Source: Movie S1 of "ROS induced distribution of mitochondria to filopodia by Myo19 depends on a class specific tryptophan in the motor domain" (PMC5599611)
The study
The authors use cultured human U2OS cells to ask how reactive oxygen species relate to filopodia (thin actin-based protrusions) and to the position of Myo19, an actin-based motor bound to the outer mitochondrial membrane. They also study the enzymology of its motor domain.

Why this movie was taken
To follow Myo19 and actin over time in living cells stimulated with 0.2 mM H2O2. The cells were transfected with full-length Emerald-tagged Myo19 (green) and Ruby-tagged LifeAct, which labels actin (red); overlap looks yellow. Mitochondria have no separate label. Single merged panel, live fluorescence imaging at 37 °C. The printed clock (h:min:s) runs from 00:00:00 to 01:34:31 over 200 frames, about 28 s apart on average. The exact moment of H2O2 addition relative to the first frame is not stated. A scale bar is drawn but its length is not given for the movie. Fluorescence may bleach during imaging.

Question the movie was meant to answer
After H2O2 stimulation, what happens to the actin at the cell edge, and where is Myo19 relative to any protrusions over time?

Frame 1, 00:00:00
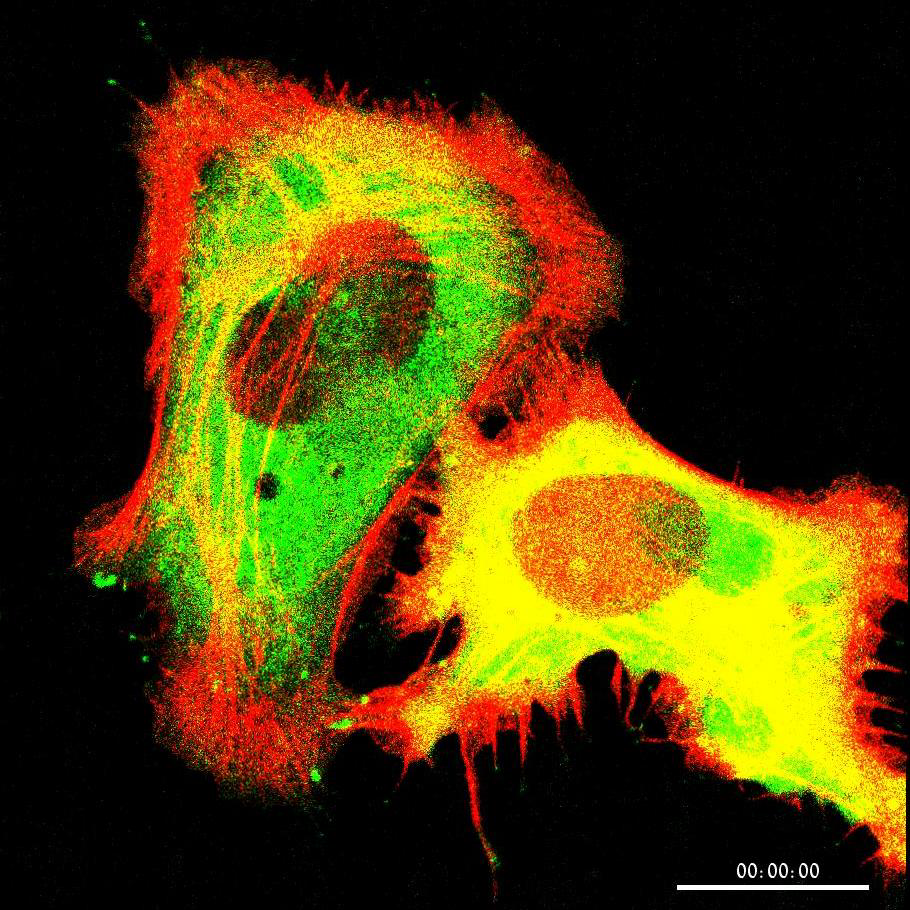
These two U2OS cells are spread and adherent, with actin and mitochondrial Myo19 largely occupying different zones. Actin filaments form contractile stress fibres and a dynamic meshwork at the margin, where polymerisation can push out flat lamellae or bundle into filopodia. Myo19, anchored in the outer mitochondrial membrane, is known to walk toward barbed ends, which in filopodia point to the tip, so it could in principle carry mitochondria outward. The experiment asks whether peroxide, an oxidative signal, remodels the edge and shifts Myo19 along it.

At this moment LifeAct marks long stress fibres through the left cell, broad actin-rich margins and short spikes. The right cell also has tapered processes at its lower border, one of them long; a single frame cannot tell growing filopodia from retraction fibres. Myo19 fills the cell bodies, is low in the nuclei and is sparse in most of the margin. A few Myo19-positive spots already lie at or beyond the edge, including one along the long process, so peripheral Myo19 is not absent at the start. Whether they are mitochondria, or debris left on the substrate, is unclear. The diffuse Myo19 signal does not resolve mitochondria, and the right cell's overlap probably reflects strong expression and saturation rather than binding. Because the time of peroxide addition is unknown, this may not be an unstimulated baseline.

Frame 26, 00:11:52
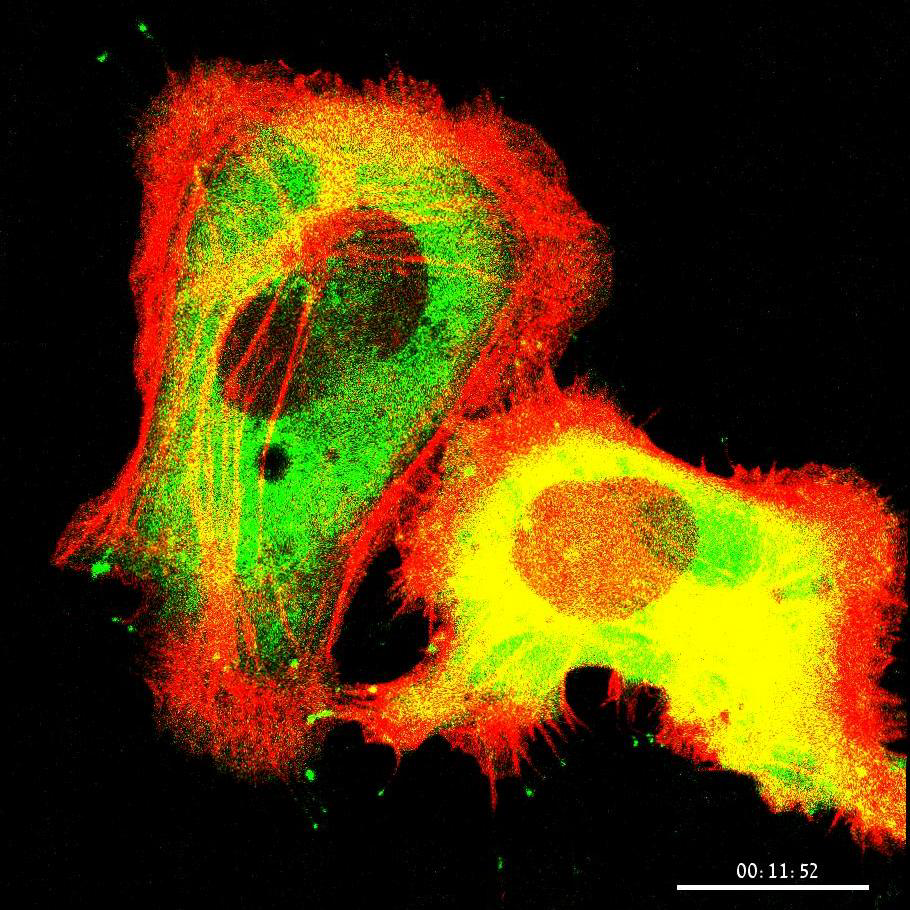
The cells are remodelling their edges by spreading in some places and withdrawing in others, without yet a general burst of filopodia. The right cell's actin-rich margin fills out, closing several small gaps facing its neighbour and at its far side, which suggests lamellar protrusion driven by actin polymerisation. The left cell redistributes its sheet: its upper margin advances while its lower margin draws back. At its lower corner the blunt fan sharpens into a tapered LifeAct process, which already reaches well past the Myo19 patch beside it.

The right cell's long lower process thins as its thick LifeAct shaft shortens toward the cell. The Myo19-positive spot stays almost in place, and a faint LifeAct thread persists beyond it, so the process has lost most of its bundled actin without clearly detaching. Two shorter neighbouring spikes also shorten away from Myo19 spots at their ends, and the left cell's lower margin uncovers a Myo19 spot as it retreats. In all these places Myo19 is left outside by withdrawing actin, which looks like outward movement but is not walking.

Beyond the left cell's upper corner, one spot on a thin thread swings outward, so it is probably not stuck debris. Most Myo19 stays in the cell bodies. The left cell's larger Myo19-free void about doubles in area, perhaps a swelling vacuole. None of this can be assigned to peroxide without the addition time.

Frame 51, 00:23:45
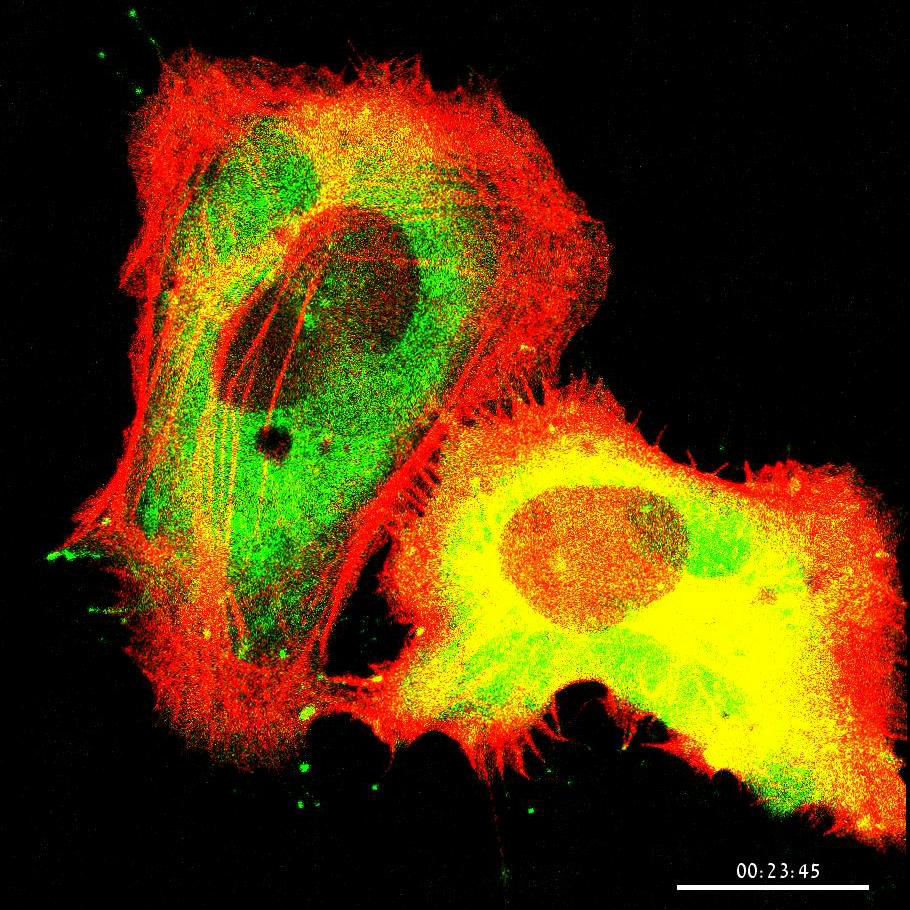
The left cell now moves Myo19 out along an actin process that already exists. At its lower corner the Myo19 patch lags behind the tip of the tapered LifeAct process until about 00:19; then it stretches into a streak and runs to the tip in about five minutes, while the actin tip stays where it was. Movement relative to the actin tip argues against the patch being pushed out by tip growth and fits a barbed-end-directed motor, though flow of membrane inside the process could also carry it. In a second process just below, a smaller Myo19 spot rides outward at the end of a lengthening process, and a Myo19 streak from the cell side begins to reach it.

Traffic also runs the other way. Beyond the upper corner, a Myo19 spot splits from the end of one thread and travels steadily inward to near the cell edge while its partner stays at the end, as retrograde actin flow would produce.

Elsewhere the edge becomes spikier. LifeAct-rich spikes grow more distinct along the left cell's upper margin, the right cell's upper border and the contact, where a row of short parallel spikes appears. New filopodia are plausible, though local withdrawal between adhesions could also leave spikes, especially at the scalloped lower border. The right cell advances into the gap below the contact. Its long lower process again shows a continuous thin LifeAct strand to its Myo19 spot. Most Myo19 stays central, and the void swells a little more before levelling off near 00:19.

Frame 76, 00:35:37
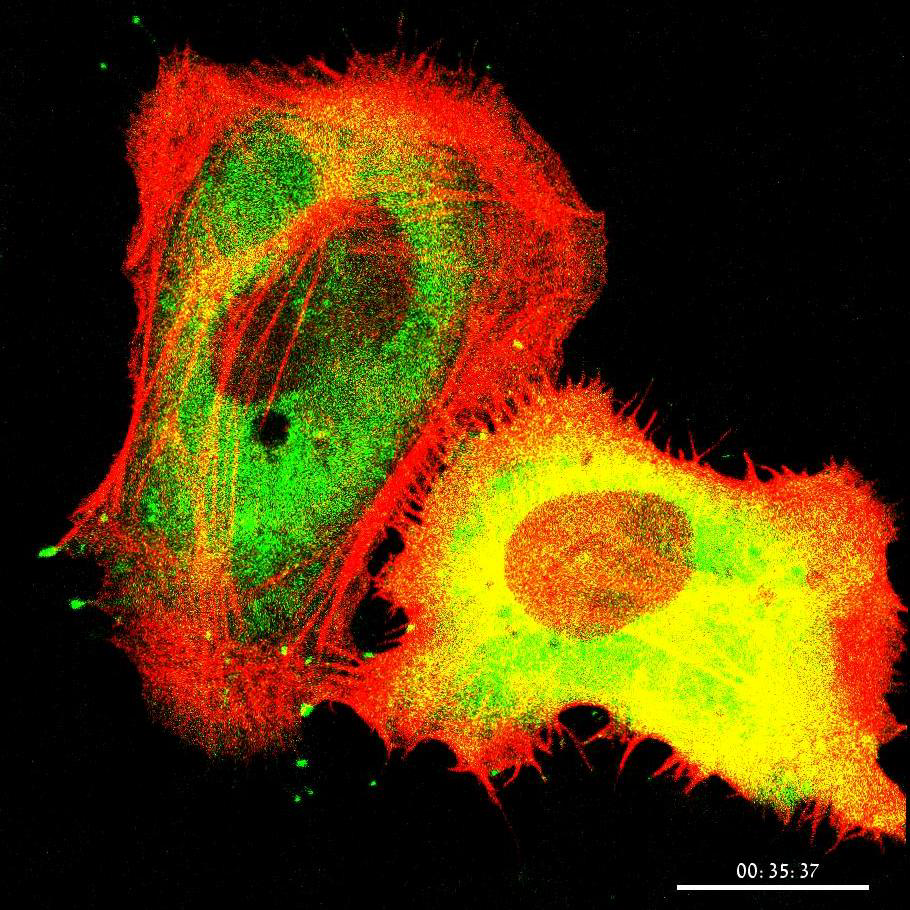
The cells now shift clearly toward filopodium-rich edges. Slender LifeAct spikes lengthen and multiply along both upper borders, some reaching well beyond the former margin, which retraction alone would not explain; bundled actin is probably polymerising at their tips. The right cell also pushes into the gap beside its neighbour, dividing it with actin-rich contacts, and nearly encloses one arch along its lower border.

At the left cell's lower corner, both Myo19 streaks condense into compact terminal patches by about 00:28. The upper one then stays at its tip. The lower one gains signal severalfold as a Myo19 streak from the cell side merges with it, and it keeps moving out with its lengthening process. Delivery along the process followed by retention at the tip is what a barbed-end-directed motor should give, although membrane movement could also gather material there.

The spot that had been travelling inward at the upper corner reaches the cell edge, so Myo19 is being returned as well as delivered. Small Myo19 spots appear near a few new upper spikes, but many spikes carry none and most Myo19 remains central.

The long lower process thickens near its base while its distal Myo19 spot fades, from retraction, bleaching or focus change. Edge remodelling fits a peroxide response, but its timing cannot establish cause.

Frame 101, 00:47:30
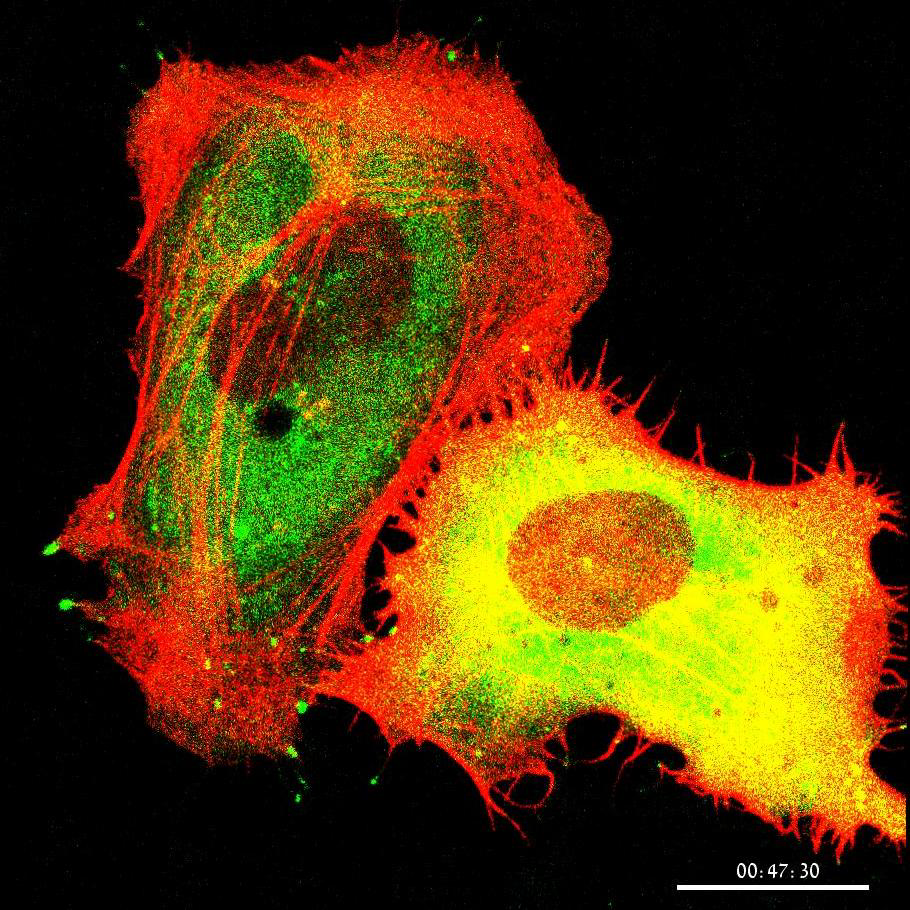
The right cell is now losing flat lamella while keeping its actin bundles. Its upper margin smooths into a concave, LifeAct-rich edge carrying longer, well-separated spikes, and arches open along its outer and lower borders. Filopodial growth probably accounts for the longest upper spikes, but where the sheet has withdrawn between anchored points, as at the upper outer corner and around the lower loops, retraction fibres explain them equally well. The left cell keeps its stress fibres and broad outline.

Myo19 stays in compact patches at the left cell's lower corner. The lower one moves farther out with its process while a notch opens between the two, so tip retention outlasts local edge withdrawal.

The clearest Myo19 traffic is now inward. Both spots beyond the upper corner leave the ends of their threads at about 00:39 and run steadily to the cell edge over about ten minutes, leaving only dim remnants behind; below the cell, spots also end up closer to or under the margin. Retrograde flow along the threads, or their shortening, would produce this, and it is opposite to what the motor alone should do. A bright Myo19-positive spot appears suddenly at the upper margin near the end of the interval. It jumps between exposures and is even caught at two places in one exposure, so it is a particle drifting in the medium, not Myo19 delivered by the cell.

Most spikes still lack visible Myo19. Its dimming in the left cell body may be bleaching rather than export.

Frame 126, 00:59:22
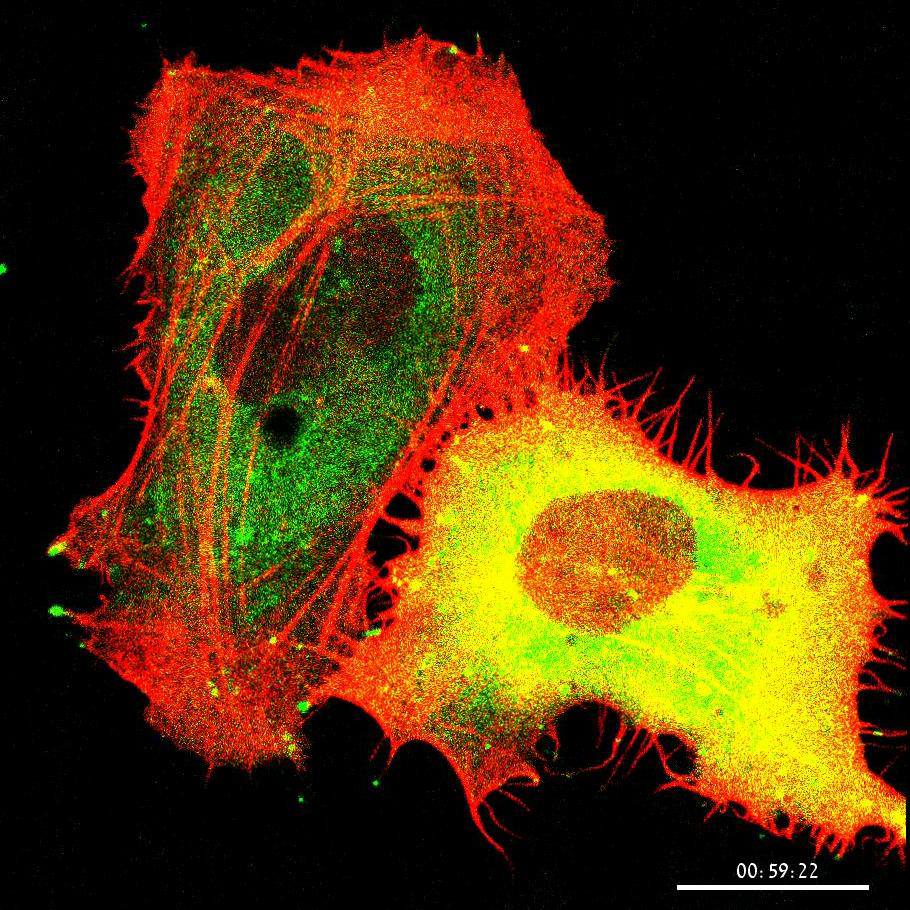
The cells are extending their filopodium programme, most strongly in the right cell. Its upper margin gains a dense fan of long, criss-crossing LifeAct spikes next to the contact. They project well past a nearly stationary edge, so barbed-end polymerisation is a better explanation than retraction. One spike bends into a hook; a faint Myo19-positive thread continues from its curled end, so it may be buckling against a tethered tip rather than waving free. Along the outer border the sheet withdraws while spikes lengthen, so retraction fibres probably contribute there. The left cell now joins in, sprouting short spikes from its previously smooth outer flank.

Myo19 does not follow this actin growth in proportion: most new spikes carry no visible spot. The left cell's lower corner patches persist, the lower creeping outward with its process and the upper barely moving or slipping slightly in. Other Myo19 moves inward. Both upper-corner spots reach the sheet and merge with it, and on one of the right cell's outer spikes a short Myo19 streak slides from the outer part toward the base, then slows. Retrograde flow of the bundle is the simplest explanation. Below the left cell one spot stays fixed while the sheet re-advances over its neighbours, suggesting an anchored tip or material on the substrate. The bright particle at the upper margin keeps jumping about, so it is not cellular traffic. Another spot far outside that cell has no visible actin link, so its origin is unclear.

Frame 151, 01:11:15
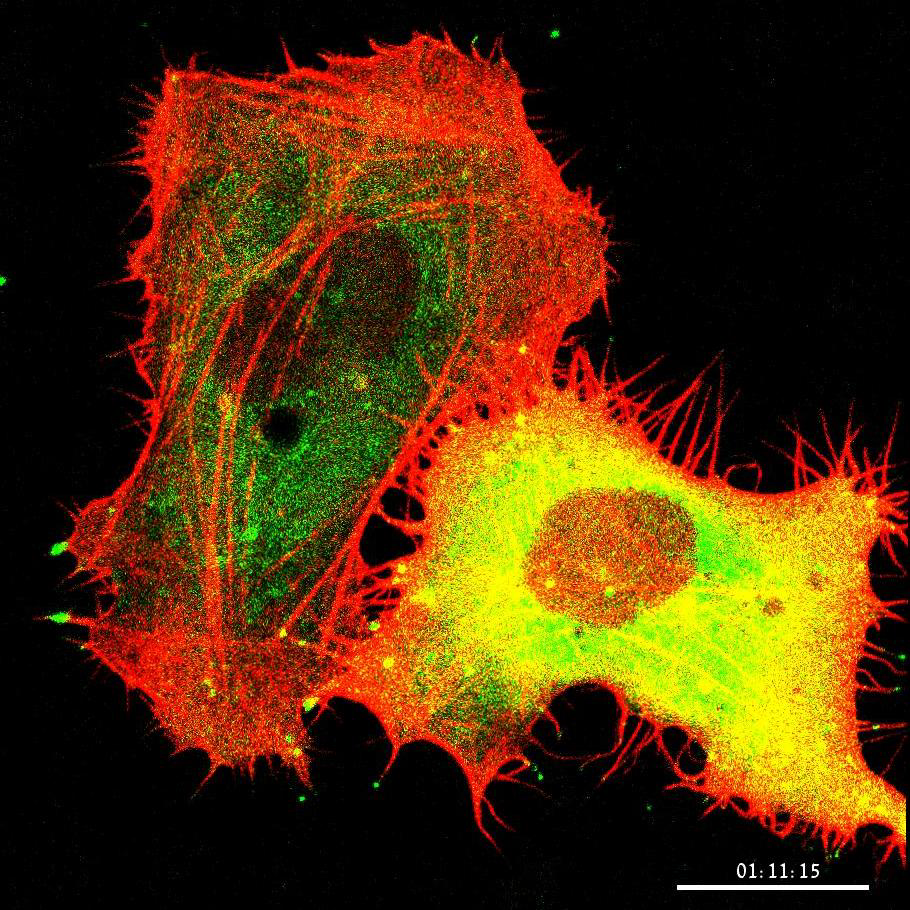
The left cell has now joined the filopodial response around much of its edge. LifeAct spikes bristle from its upper outer corner, outer flank and lower border. At the upper outer corner the flat sheet draws back, yet some spikes reach past its former margin, so actin bundles are probably elongating as the lamella retracts. The right cell lengthens its upper fans from a nearly stationary edge, while an opening at the contact widens and leaves taut actin strands, which are better explained by retraction.

Myo19 no longer advances at the left cell's lower corner. The upper patch holds still and the lower slips slightly back, with a faint actin strand now extending beyond it. Continued assembly past a stalled patch, or retrograde flow, could explain this. On the right cell's outer spikes, two Myo19 spots hold their places toward the far ends while the short streak sits near a base, so Myo19 can be retained at different points along neighbouring bundles; most spikes still lack any. The bright particle near the left cell's upper margin stops jumping at about 01:03 and stays put beyond the cell, so it has probably stuck to the substrate; its arrival by drifting means it was not left there by a retracting fibre.

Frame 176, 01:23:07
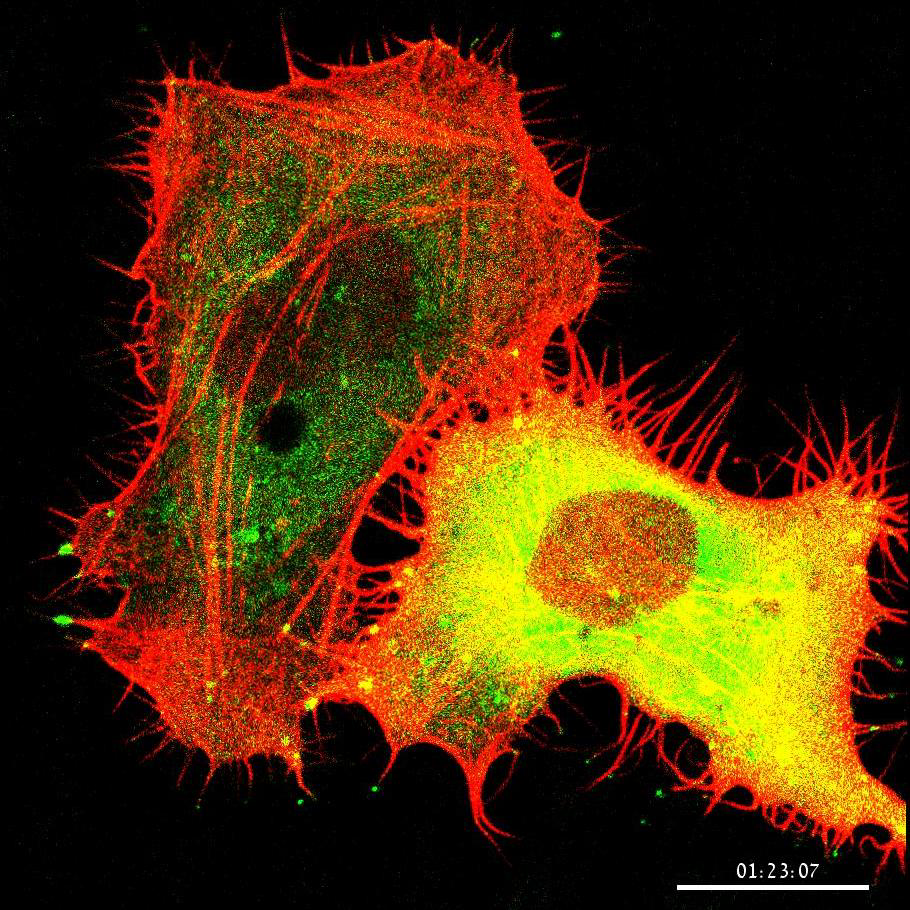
The left cell now carries the filopodial response around nearly its whole free edge, including the flank facing open space above its neighbour, where short stubs have become slender LifeAct spikes. They pass the former margin while the sheet between them holds or pulls back slightly, so tip polymerisation probably outpaces retrograde flow. The upper margin is more scalloped, however, and lamellar withdrawal may expose spikes there. The right cell's upper fans lengthen further, but its hooked spike is largely lost, consistent with collapse or resorption of a poorly anchored bundle.

Myo19 still does not track this growth. Both patches at the left cell's lower corner sit slightly closer to the cell, while fine actin spikes project around the upper one; this favours stalling or slow rearward flow over continued outward walking. Spots below the left cell remain nearly fixed near spike ends, so tip anchoring or residue on the substrate both remain possible. Most new spikes lack visible Myo19, and most signal stays in the cell bodies.

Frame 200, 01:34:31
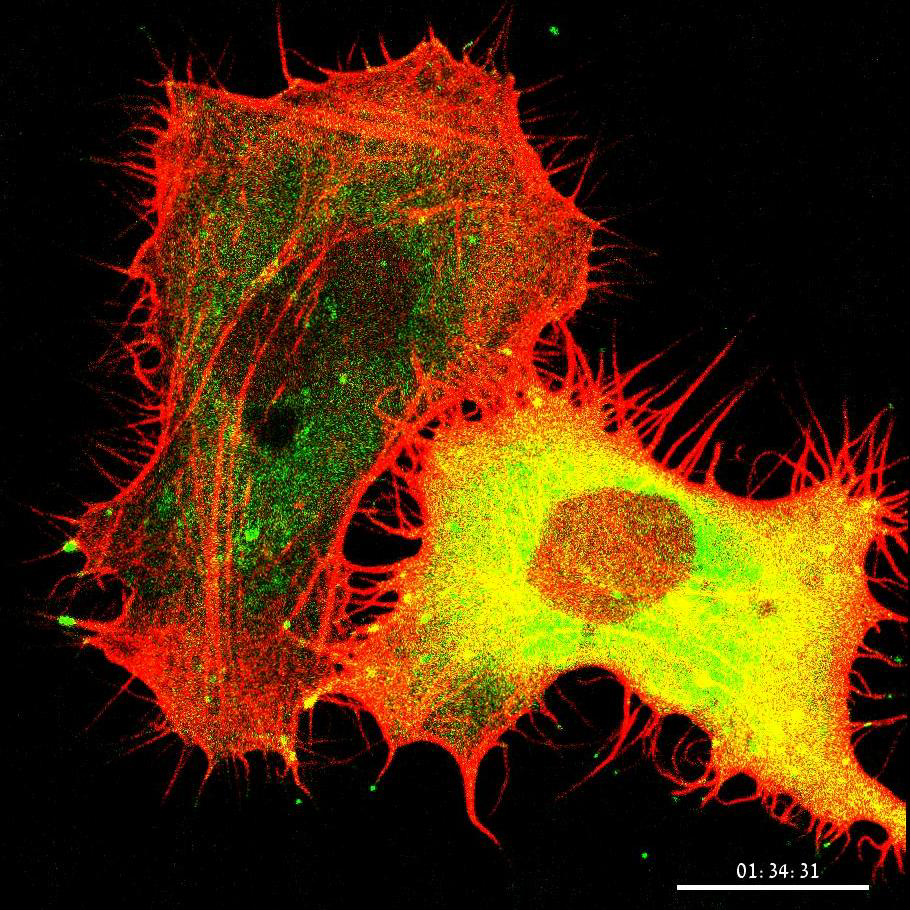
The filopodial response is sustained to the end, with both cells elongating actin bundles while the sheet between them holds or draws back. The right cell's longest upper spikes reach further from an almost fixed margin, and the left cell's flanks and lower border carry longer, finer spikes, so tip assembly still appears to outpace retrograde flow. Loss of lamella contributes too: the left cell's upper margin becomes more concave, its lower-corner notch widens, and the opening at the contact enlarges, leaving strands. Some bundles curl into loops under the right cell and on the left cell's outer flank, probably buckling where tip adhesion is weak.

Both lower-corner Myo19 patches edge slightly inward again, while actin spikes project well beyond the upper one. Retention in peripheral processes therefore fits better than continued outward walking. Most spikes still lack visible Myo19, so the movie supports local accumulation at a few protrusions, not wholesale redistribution, and without the addition time it cannot establish peroxide as the cause.

